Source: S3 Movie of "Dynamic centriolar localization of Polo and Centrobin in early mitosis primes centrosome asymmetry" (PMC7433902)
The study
The authors examine how the two centrosomes of Drosophila larval neural stem cells (neuroblasts), each built around older "mother" and younger "daughter" centrioles, come to differ, and whether the placement of centriolar proteins affects their behaviour as microtubule organizing centers (MTOCs).

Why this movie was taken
It tests a nanobody trap. The neuroblast, filmed live by spinning disc confocal in a dissected, intact larval brain, expresses YFP::Centrobin (green, a centriolar protein), mCherry::Jupiter (white, microtubules) and PACT::vhhGFP4, an anti-GFP nanobody that also binds YFP, fused to a centriole-targeting domain and meant to hold the YFP-tagged protein mainly on the mother centriole. Both UAS lines are driven by worGal4. Single merged panel. The printed clock is hh:mm, from -00:06 to 01:12, about 3 min per frame; 00:00 is telophase of the first division. Scale bar 3 µm. Per the caption, red and blue arrows mark the centrosomes inherited by the neuroblast and the ganglion mother cell (its smaller sibling), respectively; none are visible in the first and last frames.

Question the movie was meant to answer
With Centrobin trapped this way, what do the centrosomes and their microtubules do over the cell cycle, where and when?

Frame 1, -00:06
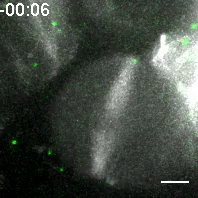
The neuroblast is in mitosis, probably late metaphase or the start of anaphase, six minutes before telophase. Jupiter marks a narrow bipolar spindle about 13 µm long that nearly spans the cell, with a dim gap midway where the unlabelled chromosomes probably sit. Centrobin forms a distinct focus at one pole, while the opposite pole, close to the cortex, has only a faint spot. This may reflect unequal loading or a centriole partly out of focus. Neighbouring cells carry their own Centrobin foci and microtubules.

The neuroblast divides asymmetrically, renewing itself and budding off a smaller ganglion mother cell. From other work, the daughter-centriole centrosome normally keeps Centrobin and Polo, stays an active MTOC through interphase and remains near the apical cortex, helping to fix the next spindle axis [PMC10074082]. The mother-centriole centrosome sheds its pericentriolar material, wanders, then matures again before mitosis and usually passes to the ganglion mother cell.

The PACT-nanobody trap is meant to hold Centrobin on the mother centriole. The test is whether that placement alters which centrosome nucleates microtubules in interphase, and when. Spindle poles normally both nucleate in mitosis, so this frame cannot answer it. Nor does it yet show which pole the neuroblast will inherit, since no cleavage furrow is visible.

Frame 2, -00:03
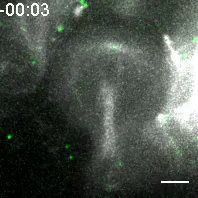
The neuroblast has moved into late anaphase, dismantling the metaphase-type spindle and building a central spindle. Jupiter now marks a column about 7.5 µm long in the middle and lower part of the cell, probably antiparallel microtubules left between the separating chromatids. The dim zone between this column and the upper pole is where one chromatid set probably lies, though DNA is unlabelled.

The centrosome with a Centrobin focus at the cortex of the broader cell half spreads its microtubules along that cortex as a shallow cap. It is therefore still associated with an aster as its spindle fibres thin. The opposite pole has a weaker Centrobin spot and no comparable aster, perhaps partly because of focus. Another spot, about as bright as the upper focus, lies beside the lower end of the column, so Centrobin brightness alone does not single out one centrosome here.

The cell looks narrower on one side toward that end, which may be early, off-centre furrowing. If so, the neuroblast will inherit the centrosome with the cap. Whether it stays an active MTOC must be judged in interphase.

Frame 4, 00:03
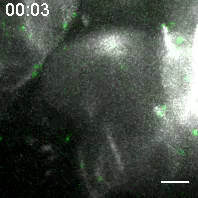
The neuroblast has passed through telophase and is entering the next interphase with a strong MTOC at its apical cortex. The central spindle first compacted into a short, bright Jupiter rod at 00:00, then thinned to a faint strand reaching into the small daughter. This fits the furrow bundling the midzone and the bundle then being dismantled, though focus could contribute to the fading. The off-centre division supports the earlier guess that the large cell, the neuroblast, inherits the centrosome with the apical cap.

At that centrosome, the shallow microtubule cap has become a dense, rounded aster about 3 µm across, centred on Centrobin. Nucleation there has therefore outlasted spindle disassembly, but it is too early to call this stable interphase activity. A second weak Centrobin spot lies about 2.4 µm deeper; it may be the partner centriole separating, but one frame cannot establish that. The presumed ganglion mother cell shows Centrobin spots about as bright as the apical one, but only sparse microtubules. Centrobin therefore appears to be present on both sides of the division while the large aster is only on one.

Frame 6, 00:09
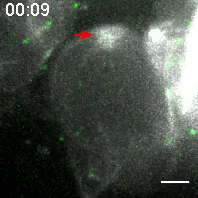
The neuroblast completes its exit from mitosis while its apical centrosome keeps nucleating or anchoring microtubules. The last central-spindle strand thins by 00:06 and is no longer distinguishable at 00:09, as expected when midzone bundles disassemble, and the large cell takes on a rounder outline. The Jupiter aster nevertheless persists, still about 3 µm across but perhaps slightly less dense, with Centrobin at its centre. It has moved outward by almost 1 µm, but the apical cortex has moved nearly as far, so the centrosome stays about 1.5 µm beneath it. This fits a centrosome held to the cortex and carried along as the cell rounds up or the tissue shifts, without needing a new pull.

The red arrow confirms that the neuroblast inherited this centrosome. Its activity has therefore lasted into early interphase, but the frames cannot tell whether Centrobin there sits on the mother or daughter centriole. The weak deeper Centrobin spot is barely visible at 00:06 and not traceable at 00:09, so centriole separation remains unproven. The presumed ganglion mother cell retains a Centrobin focus of similar brightness but no comparable aster.

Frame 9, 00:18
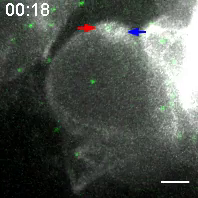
The neuroblast keeps its apical MTOC through early interphase, and the aster now stretches along the cortex, probably because its two centrosomes are moving apart inside one shared array. Jupiter forms a nearly round patch of about 2.6 by 2.3 µm at 00:06, which becomes 3.5 by 1.5 µm by 00:18. The red and blue arrows point at opposite ends of it, so the centrosome destined for the next ganglion mother cell is placed within the microtubule-rich patch. The two ends are not yet separate lobes. A clear Centrobin focus lies on the retained side only.

A weak Centrobin spot lies beyond the other end of the aster at 00:15–00:18, without microtubules of its own. It could be a shed centriole, an aggregate or part of the neighbouring cell.

A brighter, mobile Centrobin spot deeper in the neuroblast likewise has no Jupiter around it and may be an aggregate. By contrast, the ganglion mother cell's Centrobin focus gathers a compact Jupiter patch roughly 1 µm across from 00:12, so its centrosome appears to keep or regain a little MTOC activity, far less than the apical one.

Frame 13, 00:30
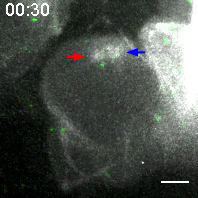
The neuroblast now appears to keep both centrosomes together near the apical cortex, sharing an active microtubule array instead of one staying and the other shedding its microtubules. Jupiter forms a mass about 3–4 µm wide throughout, and by 00:30 it resolves into two adjoining lobes of similar brightness, about 1.9 µm apart, each with weak Centrobin and each on the side marked by one arrow. Centrobin is clearer on the retained side at 00:24–00:27, where two foci about 1 µm apart appear at 00:27, yet the weakly labelled side holds just as many microtubules.

Prolonged nucleation at both would fit trapped Centrobin sustaining pericentriolar activity on the mother centriole while the daughter stays active too. Polo recruitment is a plausible route, but it is not imaged, and overlapping arrays could still hide unequal activity. In the study's untrapped YFP::Centrobin neuroblast, only one apical array is evident at this stage.

At 00:30 the array lies a little deeper, about 1.6 µm from the cortex, perhaps through looser anchoring or a shape change. The extra Centrobin spots, one now just beneath it, come and go, so their identity remains uncertain. The presumed ganglion mother cell still has no comparable aster.

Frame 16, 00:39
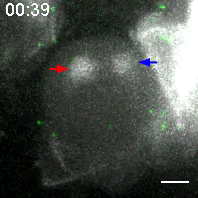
The neuroblast is now separating its two centrosomes, probably preparing to build the next bipolar spindle. Their Jupiter arrays stay about 2 µm apart until 00:36, then move quickly to roughly 4.4 µm by 00:39 as two distinct asters with a gap between them, lying side by side across the apical region. Such a late, abrupt separation fits the rise in mitotic kinase activity before prophase, when kinesin-5 and cortical dynein commonly drive centrosomes apart. Neither motor is imaged, and tilt of the pair could affect the measured distance.

Both centrosomes bring microtubules with them, strengthening the case that two active MTOCs made up the shared apical array. Their asters are about equal at 00:36; by 00:39 the one the neuroblast will keep has the larger, brighter one. At 00:36 each also holds a Centrobin focus of similar brightness, so Centrobin is not visibly confined to one centrosome. Neither has a clear focus at 00:39; focal drift is likelier than simultaneous loss. Cortical Jupiter also fades along one flank, perhaps as interphase microtubules reorganize, though focus could contribute. There is no spindle yet.

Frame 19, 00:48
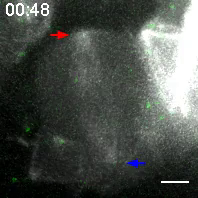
The neuroblast enters mitosis, swings its pair of centrosomes through nearly a right angle and makes them the poles of a bipolar spindle. The pair lay across the apical side at 00:39. At 00:42 the centrosome destined for the ganglion mother cell has moved basally and is about 6 µm from its partner, and by 00:45 the axis is nearly apico-basal with poles almost 13 µm apart: a turn of roughly 85° in six minutes. By then Jupiter spans the cell centre, implying that the nuclear envelope has broken down, although no envelope marker shows it. At 00:48 the poles are about 14 µm apart, with a dim midregion probably occupied by chromosomes. This fits metaphase or early anaphase, but no furrow is visible.

The retained centrosome stays apical and acts as the pivot, reaching the cortex again by 00:45, so apical polarity cues probably capture one pole and align the spindle as in normal neuroblasts. Its aster is much brighter at 00:42, though the partner may be partly out of focus. Both organize spindle poles. The late separation thus did not prevent bipolarity. A Centrobin spot marks the basal pole at 00:45, but none is distinct apically.

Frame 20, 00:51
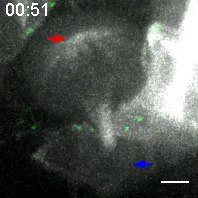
The neuroblast has gone through anaphase into late anaphase or telophase and is cleaving asymmetrically again. Its spindle has been replaced by a dense Jupiter rod, about 4.6 µm long and roughly 1 µm wide, probably antiparallel midzone microtubules being bundled by kinesins and compressed by the furrow. The neuroblast's flank now curves inward to the rod, which lies well basal of centre, leaving a large apical cell and a small ganglion mother cell. The rod is shorter than at -00:03 and longer than at 00:00, so this stage falls between them and the cycle lasts slightly over 51 minutes. That makes anaphase the likelier reading of 00:48.

The retained centrosome's microtubules spread beneath the apical cortex as a shallow cap several micrometres wide, as they did at -00:03. The dim zone below probably contains one chromatid set. The ganglion mother cell's centrosome has no clear aster, so the asymmetry at mitotic exit seems to recur, although focus could exaggerate it. Neither pole has a distinct Centrobin focus. The spots beside the rod lie in other cells: one, with a small Jupiter patch, sits in the older ganglion mother cell and is probably its centrosome.

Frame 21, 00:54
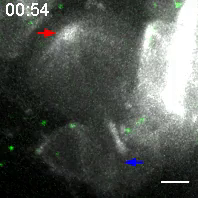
The neuroblast is finishing cytokinesis while its retained centrosome again gathers microtubules at the apical cortex. The midzone rod narrows to about 0.5–0.7 µm and shortens from roughly 4.6 to 3.5 µm, as expected when the furrow constricts and antiparallel microtubules compact into a midbody-like bundle. Its roughly 24° tilt probably reflects the daughter cells shifting as they round up. The rod now has the length it had at 00:00 but is already thinner, which puts the cycle between 51 and 54 minutes.

Apically, the broad Jupiter cap condenses into a brighter aster about 2 µm across, with a tail along the cortex. Renewed nucleation or anchoring after spindle disassembly could produce this, repeating the first division. The new ganglion mother cell still has no comparable aster, supporting a recurrent asymmetry at mitotic exit. The study's untrapped neuroblast shows the same asymmetry at this stage, so it need not depend on the trap. The apical aster lacks a distinct Centrobin focus, so this frame cannot link its activity to trapped Centrobin.

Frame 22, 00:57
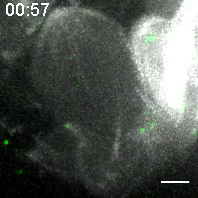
The neuroblast is completing mitotic exit by dismantling its midzone bundle and rounding up. The Jupiter rod fades, shortens from under 4 to about 3 µm, and swings from its earlier tilt to nearly upright. This repeats the thinning between 00:00 and 00:03, probably as the last antiparallel microtubules disassemble while the two daughter cells settle against each other.

The large cell now has a broad dome, its apical edge about 1.5 µm farther out, as expected when furrow contraction ends and the cortex relaxes. The compact apical aster is replaced by a weak Jupiter band along that cortex, brightest on the side where the aster lay. The equivalent stage of the first cycle had a dense aster, so real loss of MTOC activity is possible, but the changed outline makes a shift in imaging plane at least as likely. A tiny Centrobin spot deeper in the cell lacks an aster, and its identity is uncertain. The ganglion mother cell still shows no clear aster.

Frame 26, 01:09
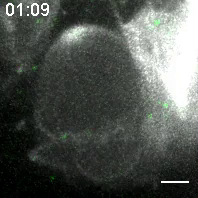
The neuroblast is in interphase again and holds a strong MTOC against its apical cortex, as it did at the equivalent stage of the first cycle. Apical Jupiter is weakest at 01:00, then rises steadily through 01:03 and 01:06, and by 01:09 forms a dense patch about 3 µm wide, flattened under the cortex with faint, diffuse Centrobin inside. The dimness at 00:57 was therefore not lasting inactivation. The apical edge and neighbouring cells shift meanwhile, so the centrosome coming back into focus is likely, though brief shedding and renewed recruitment of pericentriolar material cannot be excluded.

The patch could contain both centrioles, as inferred last cycle, but they are not resolved. A faint Centrobin spot wanders deeper in the cell until 01:06 without gathering microtubules; it could be an aggregate or an inactive centriole.

The midzone rod leaves at most a faint trace at 01:00, and the new ganglion mother cell rounds up beneath the neuroblast, still lacking a clear aster. The older daughter keeps its Centrobin focus at the neuroblast border, with a small Jupiter patch. Apical MTOC activity thus recurs in a second interphase, but a normal neuroblast also keeps one apical MTOC, so this alone does not reveal an effect of the trap.

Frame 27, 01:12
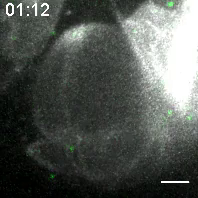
The neuroblast keeps its apical MTOC active about 18–21 minutes into its second interphase, still anchored beneath the same stretch of cortex. The Jupiter patch has hardly moved. It is slightly dimmer at its edges but has a more compact core, where Centrobin now forms a more distinct, still weak focus rather than a diffuse haze. Better focus could explain this as easily as new Centrobin loading, but it ties this MTOC to Centrobin more firmly than 01:09 did. A second bright Jupiter point lies about 0.7 µm away; this could be the partner centrosome, but is too close to resolve confidently.

The new ganglion mother cell still shows no comparable aster. A Centrobin spot near its border is probably the older daughter's centrosome; it has shifted about 1.4 µm and no longer has the small Jupiter patch seen around it before.

Over the movie, apical MTOC activity recurs in both interphases. The more telling feature is the first interphase, when two centrosomes appear to share the array before separating into a bipolar spindle. This fits trapped Centrobin keeping the mother centriole active alongside the daughter, although centriole age and Polo are not imaged.

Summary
The neuroblast divides asymmetrically, renewing itself and budding off a small ganglion mother cell. Normally, the daughter-centriole centrosome stays an active apical MTOC, while its partner sheds pericentriolar material and wanders until mitosis [PMC10074082].

Here a bipolar Jupiter spindle at -00:06 gives way to a midzone bundle and telophase by 00:00. The neuroblast's centrosome forms an apical aster, with Centrobin inside, that persists after the spindle is gone (00:03–00:18) and stretches along the cortex by 00:18. By 00:30 this array resolves into two adjoining lobes, so both centrosomes probably remain apical and active. They stay about 2 µm apart until 00:36 and separate as two asters at 00:39. The pair then swings from lying across the apical side to nearly apico-basal, about 85° in six minutes, and forms a spindle almost 13 µm long by 00:45. A second asymmetric cleavage follows at 00:51–00:54, giving a cycle of 51–54 minutes. The apical array weakens to a minimum at 01:00, perhaps through a focus shift, and is strong again at 01:09–01:12. Sustained Centrobin-dependent recruitment of pericentriolar material is a likely cause of the shared array, though Polo was not imaged.

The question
The movie answers this partly. MTOC behaviour is the clearer part: in the first interphase, both centrosomes appear to stay at the apical cortex and organize microtubules, instead of one becoming inactive. The two lobes at 00:30–00:36 show this best; 00:39 alone could reflect normal maturation before mitosis. The lobes are similarly bright until 00:36, after which the retained aster is stronger. In the study's untrapped YFP::Centrobin neuroblast, one array stays apical and the partner is marked only at 00:39, about 8 µm away. In the Asl::GFP neuroblast carrying the same nanobody, the partner leaves at 00:15 without an aster, so the nanobody alone does not keep it active. These are single cells, so they support rather than prove that trapping Centrobin is the cause. The second interphase shows apical activity but not two centrosomes, and a normal cell would also keep one. The movie cannot show that Centrobin sits mainly on the mother centriole: age is unmarked, and at 00:36 both asters hold Centrobin of similar brightness.

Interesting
1. The ganglion mother cell from the first division keeps a Centrobin focus with a small Jupiter patch, roughly 1 µm across (clearest at 00:12–00:24 and 00:45–01:00), while its sister neuroblast holds a large aster. The small cell may limit nucleation despite having Centrobin, or may lack other pericentriolar material. Confidence is moderate, because focus could hide microtubules and the patch lies near border microtubules. Full-volume imaging with γ-tubulin or Polo would test it.

2. The centrosome pair needs a rotation of about 85° because both start apically, whereas the control's two asters are already well apart across the cell when they brighten. Apical cues seem able to capture one pole late: the spindle at 00:48 lies within about 30° of the one at -00:06 in the image plane, close to the 24 ± 15° reported in three dimensions for normal neuroblasts [PMC6138640]. Confidence is moderate, since depth is not seen. Three-dimensional tracking with an apical polarity marker would test it.

3. Mobile Centrobin spots inside the neuroblast gather no detectable microtubules, although both centrosomes are accounted for by the two lobes. They are probably aggregates or extra bodies, suggesting that Centrobin alone is insufficient for nucleation. Confidence is low. Co-imaging Asterless or Sas-4 would identify them.

